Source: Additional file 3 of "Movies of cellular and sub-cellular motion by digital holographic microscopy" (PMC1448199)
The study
The authors record off-axis digital holograms of unstained specimens in transmission, using 532 nm pulsed laser light and a CCD camera, and compute amplitude and phase images from each hologram. Focus is set numerically after recording.

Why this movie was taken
It is one of a set (hologram, amplitude, phase) made from the same recording of a live paramecium in a sample with a number of euglenas. This is the amplitude version, a single greyscale panel. There is no stain or fluorescent marker; grey level is the calculated light amplitude. Holograms were taken at a fixed distance, and the reconstruction distance was adjusted over a 20 µm range with the aim of keeping the paramecium in focus, so other objects may be out of focus. Coherent (speckle) noise is expected in amplitude images. Laser and camera were triggered at 20 Hz, but the frame interval of this movie and its image area are not stated. The frames carry no clock, scale bar or labels.

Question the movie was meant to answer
What can be seen of the organisms and their movement in numerically refocused amplitude images?

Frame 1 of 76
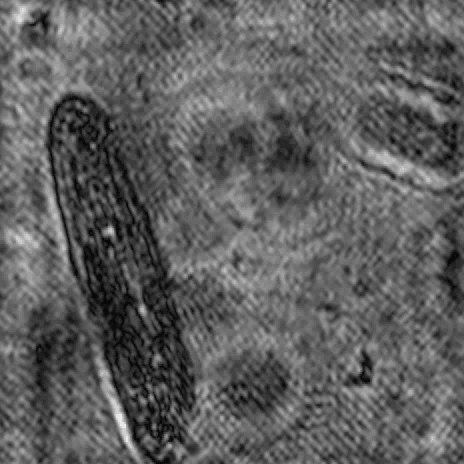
The main cell is a paramecium, a single-celled ciliate that swims and feeds with thousands of cilia set in rows along a stiff but flexible cortex. In paramecia generally, the cilia beat in metachronal waves that drive the cell forward in a left-handed helix. Calcium entering through ciliary channels reverses the beat and backs the cell away from obstacles. Food vacuoles circulate with the cytoplasm while contractile vacuoles expel water. The euglenas sharing the water are smaller flagellates that swim by beating a flagellum and can also bend their pellicle. The movie tests how much of this movement and structure survives in unstained, numerically refocused amplitude images.

Here the paramecium is extended and intact, with a smooth, rounded end and its other end at the edge of the field. Its granular cytoplasm scatters and refracts light, so the body looks dark. The lengthwise lines may follow cortical ciliary rows, though diffraction fringes could add similar lines, and the small bright spots are probably refractile inclusions or vacuoles. Individual cilia are not resolved. The broad striped body at the far side is probably a euglena at another depth: the companion hologram, refocused there, resolves it as a short, slender cell. The blurred dark discs are poor candidates for cells, because they focus near the recording plane, as specks on the optics would. One frame cannot show whether the paramecium is swimming, or which end leads.

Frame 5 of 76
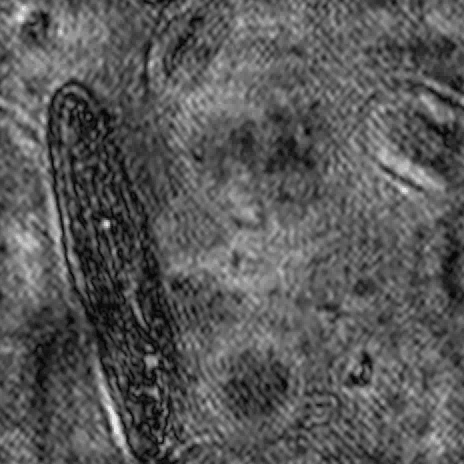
The paramecium is creeping toward its rounded end, most likely driven by its cilia, although their beat is not resolved. That end advances by roughly a sixth of the body width while a stationary dark particle elsewhere stays put, so this is not a shift of the whole field. The rounded end therefore leads for now; whether it is the anterior remains open, since a paramecium can also back up.

The cell probably also rolls or flexes slightly. The bright inclusion nearer the leading end advances less than the tip, while the rear inclusion mainly shifts sideways and the rear half appears narrower. Rolling of an asymmetric body would explain this, but cytoplasmic streaming could contribute. The rear spot looks larger, which is not enough to identify a filling contractile vacuole.

The striped body across the field retreats toward its edge, supporting a motile cell, and another body, possibly a euglena, enters ahead of the paramecium.

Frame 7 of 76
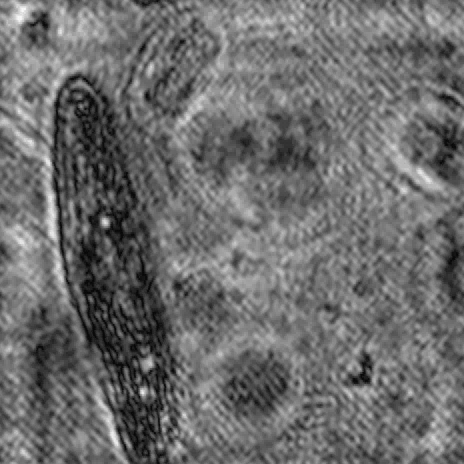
The paramecium has almost stopped advancing and is mainly turning and flexing. Its leading tip gains only a little ground and swings sideways toward the incoming neighbour, while the middle of the body shifts the other way, so the outline on that side becomes more bowed. The two earlier inclusions barely move along the cell, and the fixed particle stays put. Uneven ciliary thrust, a slight roll of the asymmetric body, or bending of the cortex could each do this.

Inside the rear half, a slender bright streak is lost and a diffuse bright patch gives way to a compact second spot. Rolling could bring different inclusions or vacuoles into view, though numerical refocusing could also sharpen or erase them, so this does not show a vacuole forming or emptying.

The probable euglena ahead has moved further in, toward the paramecium's front flank, without clear contact. The striped cell on the far side keeps withdrawing, so the neighbours move independently.

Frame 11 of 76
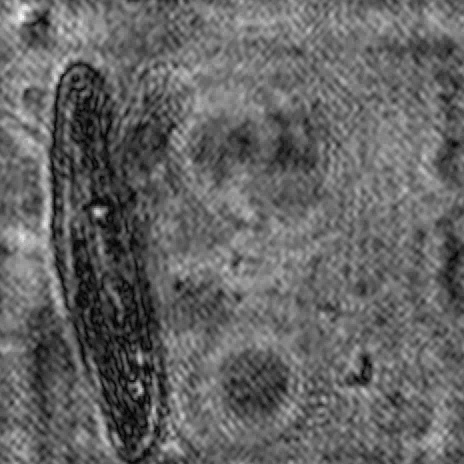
The paramecium has resumed its forward creep, then slowed and swung its rear sideways. The first part of the interval brings most of the advance and draws the hind end into view; in the second, the front stays nearly in place while the rear half moves away from the neighbouring cell's side. A pause in net thrust with uneven ciliary beating could pivot the body this way, perhaps combined with cortical flexing. The forward travel makes the rounded leading end probably the anterior; the hind end is still at the field edge, so its shape cannot yet be used.

Rolling gains support: a pale strip opens along one flank, and the rear inclusions change shape without travelling far, one narrowing and the other becoming ring-like. Focus could also cause this, so vacuole activity is not shown.

The probable euglena slides back along the front flank, several times faster than the paramecium advances, so it is swimming past. It blurs, and it lies at a different depth. The paramecium shows no reversal. The striped cell has almost left.

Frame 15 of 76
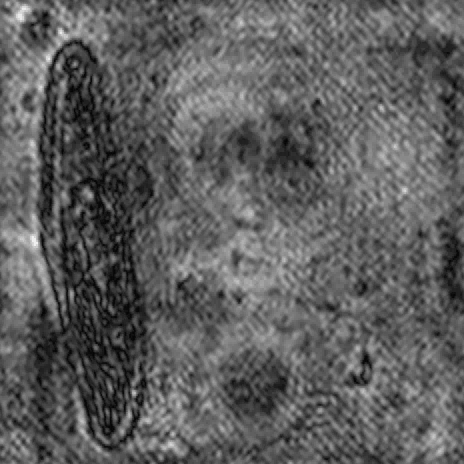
The paramecium is swimming forward again after a near-pause: most of the advance, about a quarter of a body width, comes in the second part of the interval, while the fixed particle stays put. Its hind end also swings away from the neighbour's side, so the body straightens in the field as it advances, consistent with uneven ciliary thrust.

Rolling gains a little support. The mid-body inclusion travels with the cell but becomes broader and dimmer, both rear spots fade, and a ring becomes clear near the front tip. Refocusing could do the same, so these are not evidence of vacuole discharge.

The probable euglena moves rearward from the front flank to mid-body, much further than the paramecium's advance explains, along a nearly straight oblique line that now leads across the paramecium's outline. It is most likely swimming above or below the paramecium; water driven backward by the cilia could add to its speed. The paramecium does not reverse.

Forward travel supports calling the leading end anterior.

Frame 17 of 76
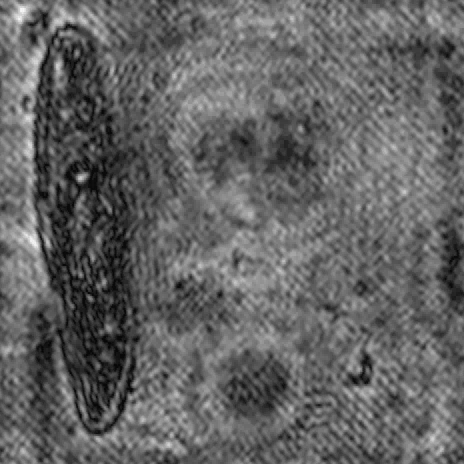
The paramecium keeps swimming forward at about the pace of the last surge. Both ends advance nearly equally, by about a fifth of a body width, while the fixed particle stays put. Body length is therefore unchanged, which points to net ciliary thrust rather than stretching or contraction. The hind end shifts sideways slightly more than the front, continuing the gentle straightening turn.

The mid-body inclusion moves forward with the cell and is again compact and bright. Its earlier broadening was therefore reversible, more like a change of focus or viewing angle than vacuole discharge. It also keeps its distance from the flank, so there is no clear sign of a large roll unless it lies near the roll axis. The tip ring and much of the pale flank strip fade, which a small roll or refocusing could explain.

The probable euglena's outline at mid-body is lost, probably because its oblique course has carried it over or under the paramecium's dark body. The leading end comes alongside a stationary dark object without visibly reversing.

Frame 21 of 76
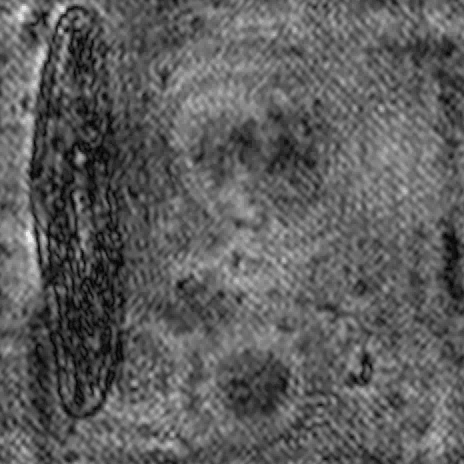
The paramecium is still swimming forward, but it is losing speed. Most of its advance, about a fifth of a body width at the front, comes early in the interval; afterwards both ends only creep ahead. Body length changes little, so weaker or less coordinated ciliary thrust explains the slowing better than contraction. The hind end keeps swinging sideways while the front shifts slightly the other way, so the cell pivots as it slows, probably because thrust is uneven around the body.

The leading end passes the stationary dark object without backing up, so there is no visible avoiding reaction. The hind flank also comes up against a blurred patch that has not moved since the start; it is a poor candidate for a cell, so no contact can be inferred. The probable euglena remains hidden behind or in front of the paramecium's body.

The mid-body inclusion keeps pace with the cell, as expected if it is carried along with little independent streaming. It looks smaller, while the rear bright patch fades, the hind outline becomes rounder and the tip ring returns. A slight roll or refocusing could explain these changes, so vacuole activity remains unproven.

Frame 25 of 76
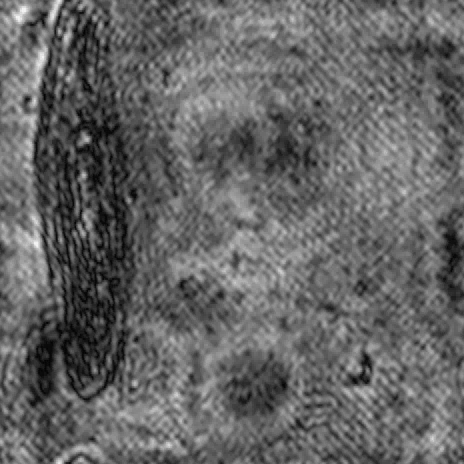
The paramecium has recovered from its slowdown and swims forward steadily. Its hind end and mid-body inclusion both advance by nearly a quarter of a body width, split almost evenly across the interval, while the fixed particle stays put. This is slower than the earlier surge, so ciliary thrust has probably returned only in part. The leading tip has left the field, so body length can no longer be checked directly.

The hind end now swings back, mostly early on. The sideways turning has therefore reversed. Alternating yaw fits the helical swimming known in paramecia, although a steering change is possible. The inclusion broadens and then becomes compact, and the lengthwise lines grow more distinct; a small roll or refocusing could explain both.

Beside the hind end a slender cell emerges from the paramecium's outline and darkens the stationary patch there. It lies on the straight continuation of the probable euglena's course, so the same cell has probably crossed above or below the paramecium without either turning aside. The small rounded outline behind the paramecium is not another cell: it completes the cut-off front when the opposite edges are joined, so it is a wrapped reconstruction of the paramecium's own tip.

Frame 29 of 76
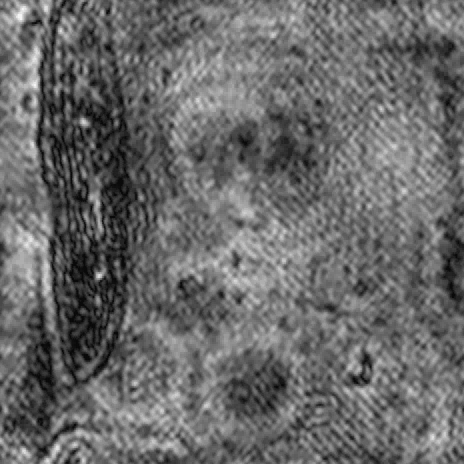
The paramecium is speeding up as it swims forward. Its hind tip and mid-body inclusion both advance by about a fifth of a body width, nearly two-thirds of it in the second part of the interval, while the fixed particle stays put. Stronger or better coordinated ciliary thrust is the likely cause. The hind tip also swings back the other way, mostly during this faster phase, so the yaw has reversed again; this fits a helical path better than a one-off push.

Evidence for a roll strengthens modestly. The rear half looks broader, and a bright streak there shifts toward the opposite flank while the mid-body inclusion holds its sideways position, as expected if it lies near the roll axis. A rear spot brightens yet keeps pace with the cell, so sharper focus is likelier than vacuole filling.

The probable euglena swims clear of the hind end, moving obliquely rearward and outward by about a third of a body width per recorded image, close to its pace before it crossed. That the paramecium kept swimming forward throughout suggests the crossing did not touch its sensitive front. The wrapped outline of the front grows behind the cell as more of the tip leaves the field.

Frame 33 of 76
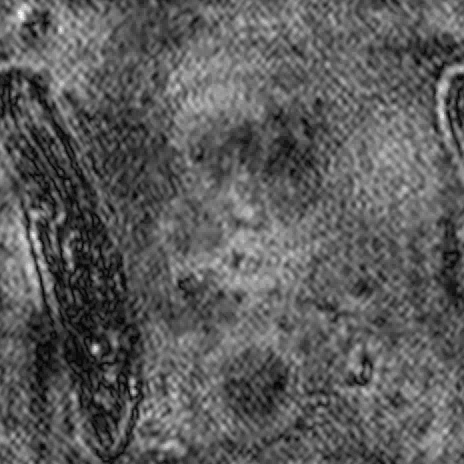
The paramecium stops, then backs up and turns, much like a *Paramecium* avoiding reaction. At first its inclusions and hind end barely move. Then the front returns into view while the hind end retreats by nearly a full body width, and the long axis swings by about 15°. Stuck debris stays put, so the field itself did not shift.

In paramecia generally, touching the front depolarizes the membrane, and calcium entry through ciliary channels reverses the beat (PMC8208649). That probably happened here, but the front was out of view, so a touch cannot be told from a spontaneous reversal, which also occurs (PMC10206458). The probable euglena is an unlikely trigger: it had passed the rear and is now gone, and touching the rear hyperpolarizes the cell and speeds it forward instead (PMC8208649). A skip in the recording could exaggerate the speed. Internal spots change too much to match reliably, perhaps through rolling or refocusing.

The wrapped outline behind the cell vanishes as the front returns, as it should. The new rim at the opposite edge, level with the cut-off front, is another wrapped piece of the paramecium.

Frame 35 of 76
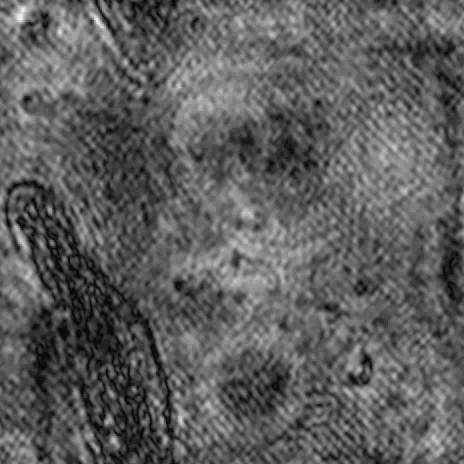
The paramecium is still swimming backward, now faster: its front retreats by more than a body width, already exceeding the hind end's retreat over the longer previous interval, while fixed particles stay put. In paramecia generally, such backing lasts while calcium in the cilia remains high enough to keep the beat reversed, so that state probably persists here. The long axis turns only a little, so this looks like the backward run of an avoiding reaction rather than the later pivot.

The whole rounded front is now visible, and the wrapped rim opposite it has gone. The hind end has left the field and its wrapped copy appears beyond the opposite border, strengthening the wrap-around explanation.

The front half now looks slender, widening into a shoulder near mid-body. A roll may have brought the oral groove's indentation into profile, which would support calling this end anterior, but bending or refocusing could contribute. No neighbour visibly follows the retreat.

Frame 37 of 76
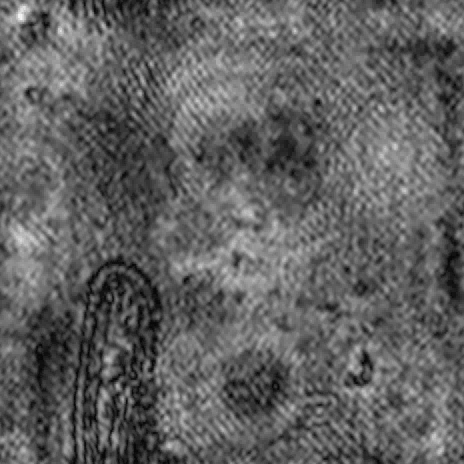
The paramecium is now turning sharply while still backing up, as in the reorienting phase of an avoiding reaction. Its front swings sideways by more than a body width and retreats by about one body width, while the long axis rotates some 20-30°; fixed particles stay put. In paramecia generally, calcium falls as the backward run ends and cilia recover forward beating unevenly, so the anterior swings around the rear and the cell gets a new heading. That probably begins here, although a curved backward path would look similar without visible cilia.

The slender front and its shoulder give way to a broader, nearly straight-sided outline, so the earlier shape was temporary. A roll could have turned the oral groove out of profile, but a straightening bend remains possible. The wrapped hind-end copy has largely vanished, perhaps because the real end now lies too far outside the recorded field. The dark patch beside the flank stays exactly in place, as it has from the start, so it is not a cell responding to the turn.

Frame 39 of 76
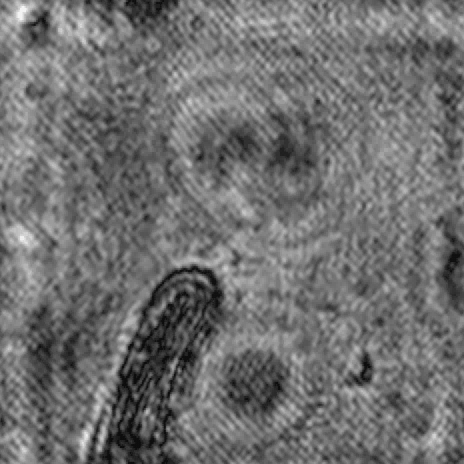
The paramecium has all but stopped backing up and is now pivoting, which favours the reorienting phase of an avoiding reaction over the curved backward path I left open. Its front swings sideways by about one body width, away from the dark patch beside its former flank, and the axis near the front tilts by roughly 25°. The tip barely retreats and the body shifts little where it leaves the field, so the turn centres well behind the front. In paramecia generally, this happens as ciliary calcium falls and different cilia recover forward beating at different times; the same uneven thrust is probable here.

The flank on the inside of the turn becomes concave behind the rounded front. Cortical bending could do this, as could a roll bringing the oral groove into profile. The bright inclusions give way to closely spaced lengthwise lines, consistent with rolling or refocusing. The stuck particle stays put, so the cell itself is turning, not the field. Forward swimming has not visibly resumed.

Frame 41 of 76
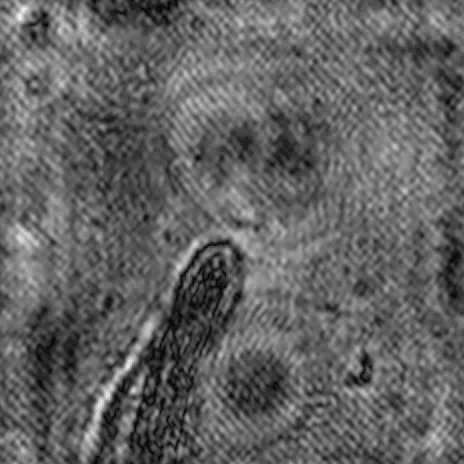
The front of the paramecium gains ground for the first time since the cell backed up. It advances by about half a body width along the new heading and shifts roughly a quarter of a width sideways, continuing the swing, while the axis near the front tilts little further. In paramecia generally, forward beating returns as calcium is cleared from the cilia, so this may be net thrust recovering at the end of an avoiding reaction. One step does not secure that: straightening of a bent body, or levelling of a front tilted in depth, could also push the tip outward, and the hind end is out of view.

The inner flank's concavity has gone, and the opposite flank now steps outward into a broad shoulder behind a slender front. Broader mid-body entering the field explains part of this, but the indentation's change of side fits a roll of the asymmetric oral-groove region better than a fixed bend; flexing remains possible. The flank swings up to the blurred round shadow, which is a fixed mark in the image rather than a neighbouring cell, so it cannot be an obstacle to the turn.

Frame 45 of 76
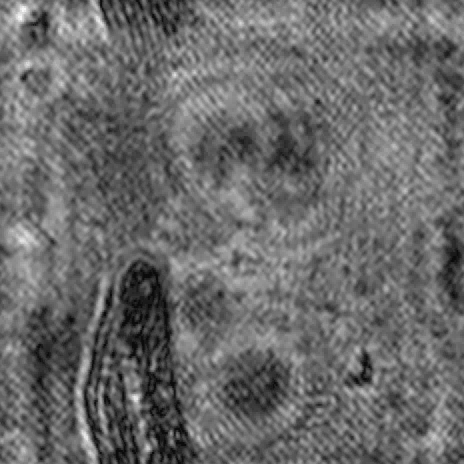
The paramecium is still reorienting: its front swings back the way it came. The tip crosses about a body width at a fairly even pace, and the long axis loses most of its tilt. The body hardly moves where it leaves the field, so the front pivots around a point toward the rear, and the advance just seen does not continue. In other work, the anterior turns while the posterior stays still, and because the cell also revolves on its long axis the turn can look alternately left and right from a fixed viewpoint (PMC8208649). That could explain this swing out and back. A simple yaw reversal or cortical bending could also fit.

The front's shoulder smooths out, then a stepped, multi-lined flank appears beside a dark tip, as a roll of the oral-groove region might produce; refocusing could add lines. The tip also drops back by roughly a quarter of a width, mostly late, through slight backing or tilting out of the plane. Forward swimming has not securely resumed.

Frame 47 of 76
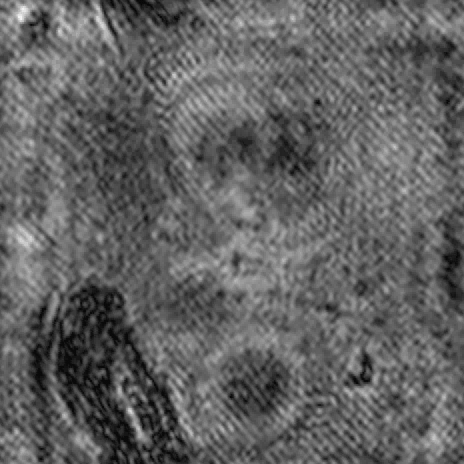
The paramecium is still reorienting: its front keeps swinging the same way, slightly faster than in the last interval. The tip moves sideways by roughly two-thirds of a body width, and the long axis passes its earlier near-straight position to tilt 15-20° the other way. The body hardly shifts where it leaves the field, and the bright inclusion there moves little, so the pivot still lies toward the rear. Continued uneven ciliary recovery is the probable cause; this wide sweep fits the conical swing better than a small yaw correction.

The tip also drops back by about a quarter of a width. Tilting explains roughly half of this; slight backing, bending or an out-of-plane turn could supply the rest. Forward swimming has not visibly resumed.

The slender front becomes broader and blunter, and the stepped flank less distinct, as rolling or refocusing could produce. The swinging flank now overlaps the fixed dark patch beside it, which does not move or change as a touched cell would. The stuck particle stays put.

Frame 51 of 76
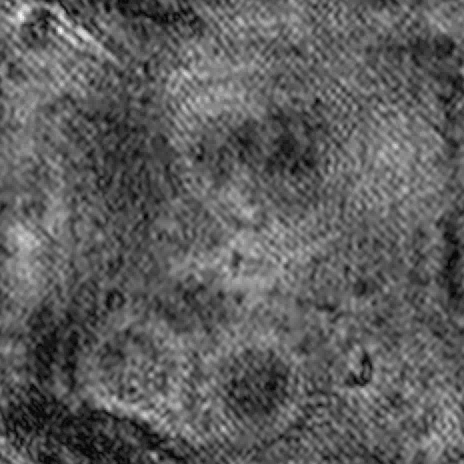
The paramecium is still reorienting, and its front is now turning through a much wider angle. The long axis rotates another 40° or so in the same direction, at an even pace close to that of the last interval, until the body lies low and strongly oblique. The front drops by about a body width, but the flank hardly moves where it leaves the field, so pivoting explains most of that retreat without renewed backing. Ciliary thrust is probably still uneven around the cell. Such a sustained turn fits a wide conical swing or a change of heading better than a small correction, but a roll cannot be followed. Forward swimming is not shown, since the tip can no longer be clearly separated from the field edge.

The cell's sharp lengthwise lines dissolve into coarse granularity, as tilting in depth or refocusing could produce. The turn uncovers the fixed dark patch and a small stationary ring. The ring lay under the tip before, so it is probably debris rather than a vacuole.

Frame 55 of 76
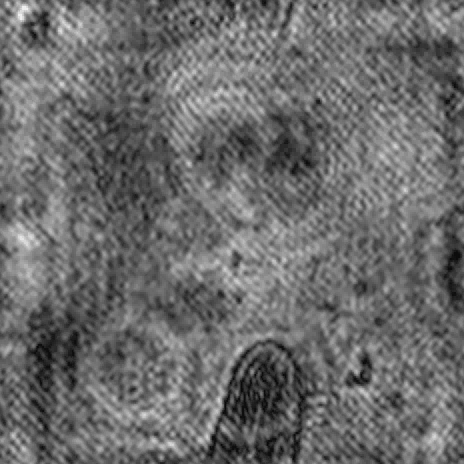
The paramecium's front now swings back the other way, so it is still reorienting and has not settled on the heading it held at the end of the last turn. First the body tilts back by some 20-25° with little shift where it leaves the field. Then it swings faster: the tip sweeps sideways by more than two body widths, and the axis rotates about 45-50° to just past upright. The body also shifts at the field edge, so the pivot now lies further back or the rear is moving too. A return this wide favours the conical swing over a lasting change of heading, with uneven ciliary thrust probably behind it. Forward swimming is not shown.

The front crosses the blurred round mark without deflection, as it must if the mark lies on the optics and not in the water. The outline and internal lines sharpen, perhaps as the cell levels out, or through refocusing. The small ring has disappeared; ciliary currents may have carried it off, or it left focus.

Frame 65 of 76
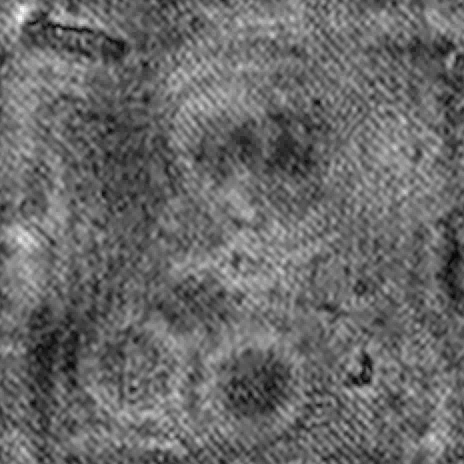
The paramecium keeps reorienting until its front leaves the field. First the tip sweeps on in the same direction by about one body width, and the axis tilts to roughly 35-40° past upright. The front also drops by over half a width, and the body shifts nearly a full width where it crosses the field edge, so the pivot lies far back or the whole cell is moving sideways. Uneven ciliary recovery probably still drives the turn. The front is then gone, and whether it swung out, backed out or swam off cannot be told, so the heading that ended the avoiding reaction is unknown.

The round mark reappears in its old place, as expected of a fixed speck on the optics; it says nothing about the paramecium's depth.

Later a slender body, about a third of the paramecium's width, glides in steadily from the opposite corner without visible bending. Its shape and independent motion suggest a euglena swimming by flagellum, though no flagellum is resolved. The unreconstructed hologram also shows it in that corner, so it is a real cell in the field and not a wrapped image.

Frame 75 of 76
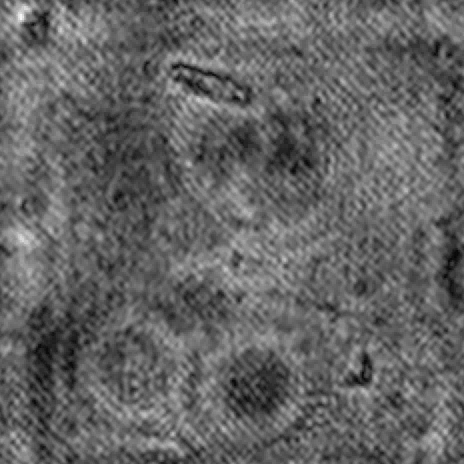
The slender cell, probably a euglena, keeps swimming through the space the paramecium left, advancing about one and a half of its own lengths. A flagellum, not resolved here, probably propels it; stuck debris and marks on the optics cannot show whether the water flows, but its changing pace and heading favour swimming over drift. Its pace is uneven: it surges early in the interval, then slows to about a third of that peak. Its long axis first flattens, then tips by some 15° and partly recovers as its path curves. In euglenas generally, the flagellum makes the cell roll along a helix, which could give this wobble, though steering could too.

The cell keeps its length without visible bending, so this is swimming rather than euglenoid squirming. A ring near the leading end comes and goes, perhaps an inclusion rolling through focus.

The paramecium does not return. Its earlier forward creep was about three times slower per frame than this swimmer, whereas free *P. caudatum* swims at about 950 µm/s (PMC6284593) and euglenas at around 100 µm/s (PMC9986316). It was therefore probably held back, for example by sliding along the glass, where *P. caudatum* slows to about 80 µm/s (PMC6284593).

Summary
Paramecia swim by coordinated ciliary beating; in other work, calcium entry through ciliary channels reverses that beat. Times are frame numbers, since the interval is unstated, and each recorded image fills two frames. The paramecium crept forward in uneven bursts through frames 1-29, nearly constant in length while both ends could be seen, with alternating yaw and probable slight roll. It stopped by frame 31 and had backed up by nearly a body width by 33, then backed faster by 35 and turned sharply by 37. Backing had almost ended by 39, and its front then swung out and back through wide angles until it left the field between 57 and 59. This sequence resembles an avoiding reaction, though its trigger and final heading were not seen.

Three slender cells, probably euglenas, also swam in the field. One left at the far edge by about frame 11. Another entered near the paramecium's front, probably crossed above or below it on a nearly straight course, and left beside the hind end by frame 33. A third entered after the paramecium had gone and swam on to frame 75. The blurred dark discs never moved and focus near the recording plane, so they are probably specks on the optics, not cells.

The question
The movie answers it partly. Amplitude contrast shows the paramecium's outline, granular cytoplasm, refractile inclusions and lengthwise lines (frames 1 and 17). Forward creep appears in frames 1-29, backing in 33-37 and reorientation in 37-57. The last slender swimmer is sharply outlined in frame 75, with independent motion. Because focus follows the paramecium, cells at other depths appear broad and striped: the companion hologram, refocused, shows the wide striped body of frame 1 as a short slender cell.

Cilia and flagella are not resolved, and no vacuole cycle can be established, because rolling and refocusing also change internal spots. Lengthwise lines may include diffraction fringes. Wrapped reconstruction puts pieces of the paramecium at the opposite edge (frames 25-35 and 49), where they can pass for other cells. Speeds in physical units cannot be measured.

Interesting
1. The paramecium backed roughly ten times faster per frame than it crept forward (frames 1-17 against 33-35), and crept about three times slower than the last euglena swam. In other work, *P. caudatum* slides along glass at about 80 µm/s against 950 µm/s in open water, because cilia touching the wall stall (PMC6284593). Creeping on glass, then leaving it on reversal, would give such a contrast. Confidence is moderate, because skipped frames could exaggerate the difference. Timestamped recordings in deep and shallow chambers, with distance from the glass measured, would test this.

2. During reorientation the front swung both ways over tens of degrees (frames 37-57), while a slender, shouldered front came and went. A cell that turns its anterior while revolving on its long axis would appear to swing alternately left and right (PMC8208649), with the oral groove rolling through view. Confidence is moderate for the swing and low for the groove. Reconstructing each hologram at several depths could recover tilt and roll, and bending should change the midline.

3. A probable euglena crossed the paramecium's outline between about frames 13 and 25, and neither visibly turned aside. Passing at a different depth is the likely reason, with moderate confidence, since the cell could not be followed while hidden. The paramecium reversed only after that cell had moved off past its rear, where touch is expected to speed swimming rather than reverse it, so the passage is an unlikely trigger. Following both cells in depth through the crossing would settle this.

